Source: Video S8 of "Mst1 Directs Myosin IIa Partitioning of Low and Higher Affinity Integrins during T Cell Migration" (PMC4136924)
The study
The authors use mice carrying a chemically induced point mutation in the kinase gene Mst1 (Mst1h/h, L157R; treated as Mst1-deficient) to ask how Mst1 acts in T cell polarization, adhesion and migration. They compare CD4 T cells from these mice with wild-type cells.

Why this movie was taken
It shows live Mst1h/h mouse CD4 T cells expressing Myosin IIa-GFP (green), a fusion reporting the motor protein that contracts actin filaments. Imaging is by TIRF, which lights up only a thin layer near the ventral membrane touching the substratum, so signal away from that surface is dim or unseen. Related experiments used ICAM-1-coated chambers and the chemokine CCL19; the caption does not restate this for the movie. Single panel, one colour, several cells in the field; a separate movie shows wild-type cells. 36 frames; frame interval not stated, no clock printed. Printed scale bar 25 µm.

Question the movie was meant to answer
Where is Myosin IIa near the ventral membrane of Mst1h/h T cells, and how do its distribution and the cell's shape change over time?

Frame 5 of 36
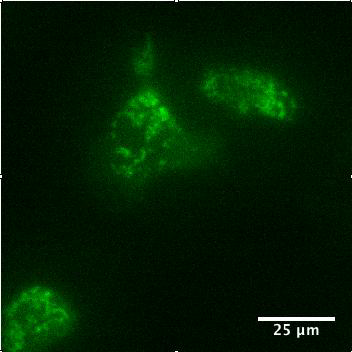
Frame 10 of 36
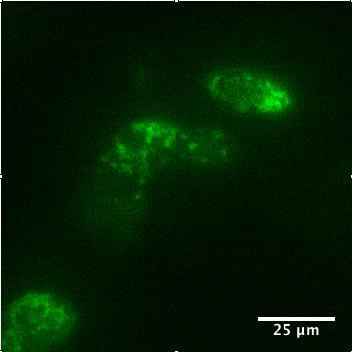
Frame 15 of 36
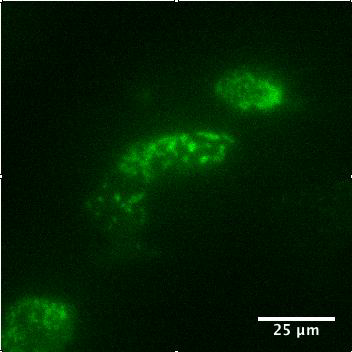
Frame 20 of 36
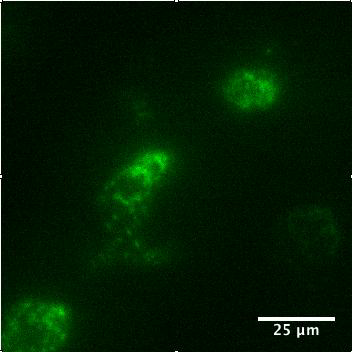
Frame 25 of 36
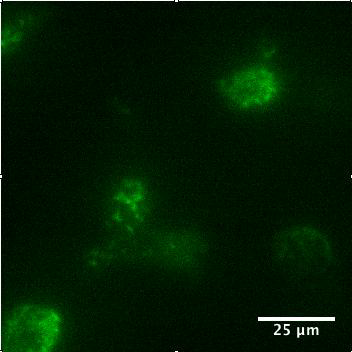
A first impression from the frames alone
Myosin IIa clusters brighten nearly in place, wait, and are collected by the advancing rear. Seen: midbody strands and puncta barely move for several frames while the rear mesh closes on them (frames 5-10, 18-25 and 30-36). New puncta appear several microns behind the dim front edge, and by frames 33-36 some form a transverse row that also holds nearly still while more appear ahead. Inference: the contractile rear may be fed mainly by filaments assembled behind the front and then overtaken, with little long-range delivery. Stationary clusters suggest coupling to substrate-anchored actin, which would mean clutch-like coupling persists without normal Mst1. Neither actin nor adhesions are labelled, and a fixed site of continual turnover would look the same.

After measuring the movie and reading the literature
Myosin clusters stay put while T cells advance
In one mutant and one normal crawling T cell, spots of the motor protein myosin stay almost fixed over the glass while the cell moves over them; in the mutant, they brighten there and begin to move forward only near the retracting tail.

A crawling cell can carry myosin to its rear, or build it in place and move over it. The first reader proposed the second for a T cell without normal Mst1. The decisive tests, photoconversion and labelled actin or adhesions, cannot be run on this movie, so assembly and anchoring remain inferences.

What is seen is clear in one long-tracked mutant cell. Of 46 tracks, 42 moved less than 0.5 µm per frame. Six late clusters moved at most about 0.1 µm per frame while the front advanced 2.0 and the rear 1.5. Kymographs show vertical streaks between sloping edges. The pattern beat displaced controls over seven frames in 5 of 6 intervals; frames 25-32 failed. The foremost new clusters appear 5-12 µm behind the dim front. Brightening beyond 1.2 times occurred in 37 of 46 tracks, and in five of five examined the core rose more than its surroundings, so membrane settling is not the main cause. The transverse row is real.

Collection by the rear is partly supported. Patches near the tail move forward 0.64 µm per frame, half the speed of the tail edge, whereas deeper patches hardly move. In frames 25-35 most signal lost behind reappears ahead; in frames 5-13 about half does; in frames 20-25 none does. My first draft claimed general loss, from sites darkening as the tail passed. That test cannot distinguish loss from carriage and I withdraw it. Conversely, a conserved total could reflect new assembly balancing loss, so "fed mainly by" these clusters is unproven.

The one wild-type cell also keeps its pattern in place, in 10 of 11 frame pairs, while its cluster centroid moves 10-44 px. Stationarity is therefore not peculiar to the mutant. This fits anchoring that survives loss of Mst1, but anchoring was not measured.

The paper reports where clusters lie, in Fig. 4 and its text, not how they move. The principle is known: in adherent keratocytes the actin network is nearly stationary and bound myosin reaches the rear because the cell advances. Myosin assembly in the lamella is established in fibroblasts. HL-60 adhesions on fibronectin or ICAM-1 lack retrograde flux, though transfected CHO cells on ICAM-1 show it.

I judge this a real T-cell example of a known mechanism. What is left as new is cluster-level behaviour in one mutant cell, with stationarity repeated in one wild-type cell. Photoconverting single clusters before the tail arrives would separate carriage, loss and turnover.

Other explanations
1. Fixed sites with continual myosin turnover: would look identical. Untested; about 40%, and compatible with the main account.
2. Membrane settling into the TIRF layer unmasks existing clusters. For: ring haze rises 20-30 levels at some clusters. Against: core rises more than ring in 5 of 5. About 15% as main cause.
3. Visible clusters delivered by flow between frames. Against: best lag-1 shift about 1 px at zero-shift correlation 0.82-0.87; no slanted feeders in kymographs. Under 5%; diffuse monomer delivery untested.
4. Clusters are simply lost at the tail by disassembly or leaving the TIRF layer. For: frames 20-25 lose 66k with no gain ahead; total cluster signal falls 61% from frame 17 to 25. Against: frames 25-35 nearly conserve the signal and near-tail patches move forward. About 30% as the dominant fate. Conversely, the conserved budget could hide new assembly ahead balancing loss, so it does not prove carriage.
5. Drift or tracker error. Against; near-tail patches in the same frames do move. Under 3%.

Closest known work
Nearest: PMC3086868 (opened), fish keratocytes: at intermediate and high adhesion the actin network is nearly stationary on the substrate, so actin-bound myosin reaches the rear as the cell advances. Same principle; different cell and integrin. What remains new is only the T-cell case on individual clusters, with motion confined to near the tail.
PMC3396643 (opened): fibroblast NMII filaments begin in lamellae, then flow rearward and coalesce, citing Svitkina 1997 and Verkhovsky 1995 (not opened). Same assembly site; rearward flow differs.
PMC3391238 (opened): HL-60 adhesions on fibronectin or ICAM-1 lack retrograde flux, but alphaL-beta2 CHO cells on ICAM-1 show it. Adhesions, not myosin clusters.
PMC13015316 (opened): neutrophil front lattices of myosin distinct from rear bundles, in vivo and in 3-D collagen; no handover in passages read.
PMC11643633 (opened): rear myosin IIA in T cells and dHL-60, actin flow measured; no stationary clusters in passages read.
PMC3421155 (opened): T-cell MYH9 knockdown at the synapse; no such tracking in passages read.
PMC4136924 (source, opened): location only.

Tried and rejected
My first draft argued that clusters are lost at the tail because fixed sites go dark when it passes. That test cannot separate loss from carriage, and the signal budget went against loss as the general rule, so the claim is withdrawn. The earlier near-tail figure of 0.36 µm/frame from nine steps is superseded by 174 patch steps (0.64). A wild-type correlation near 0.99 was the scale bar, rerun masked. A large-patch search gave inconsistent wild-type shifts of 2.8-15.6 px; that run also included the scale bar area partly and weak patches, and was replaced by overlap-only correlation. A front measure with too low a threshold was replaced. One script gave no output. Failed intervals are reported: mutant 25-32 and wild-type 2-3. Four of 46 tracks moved at 0.5 µm/frame or more and nine of 46 did not brighten by 1.2 times. The frame-36 rear budget was left out because part of the rear had left the measuring box.

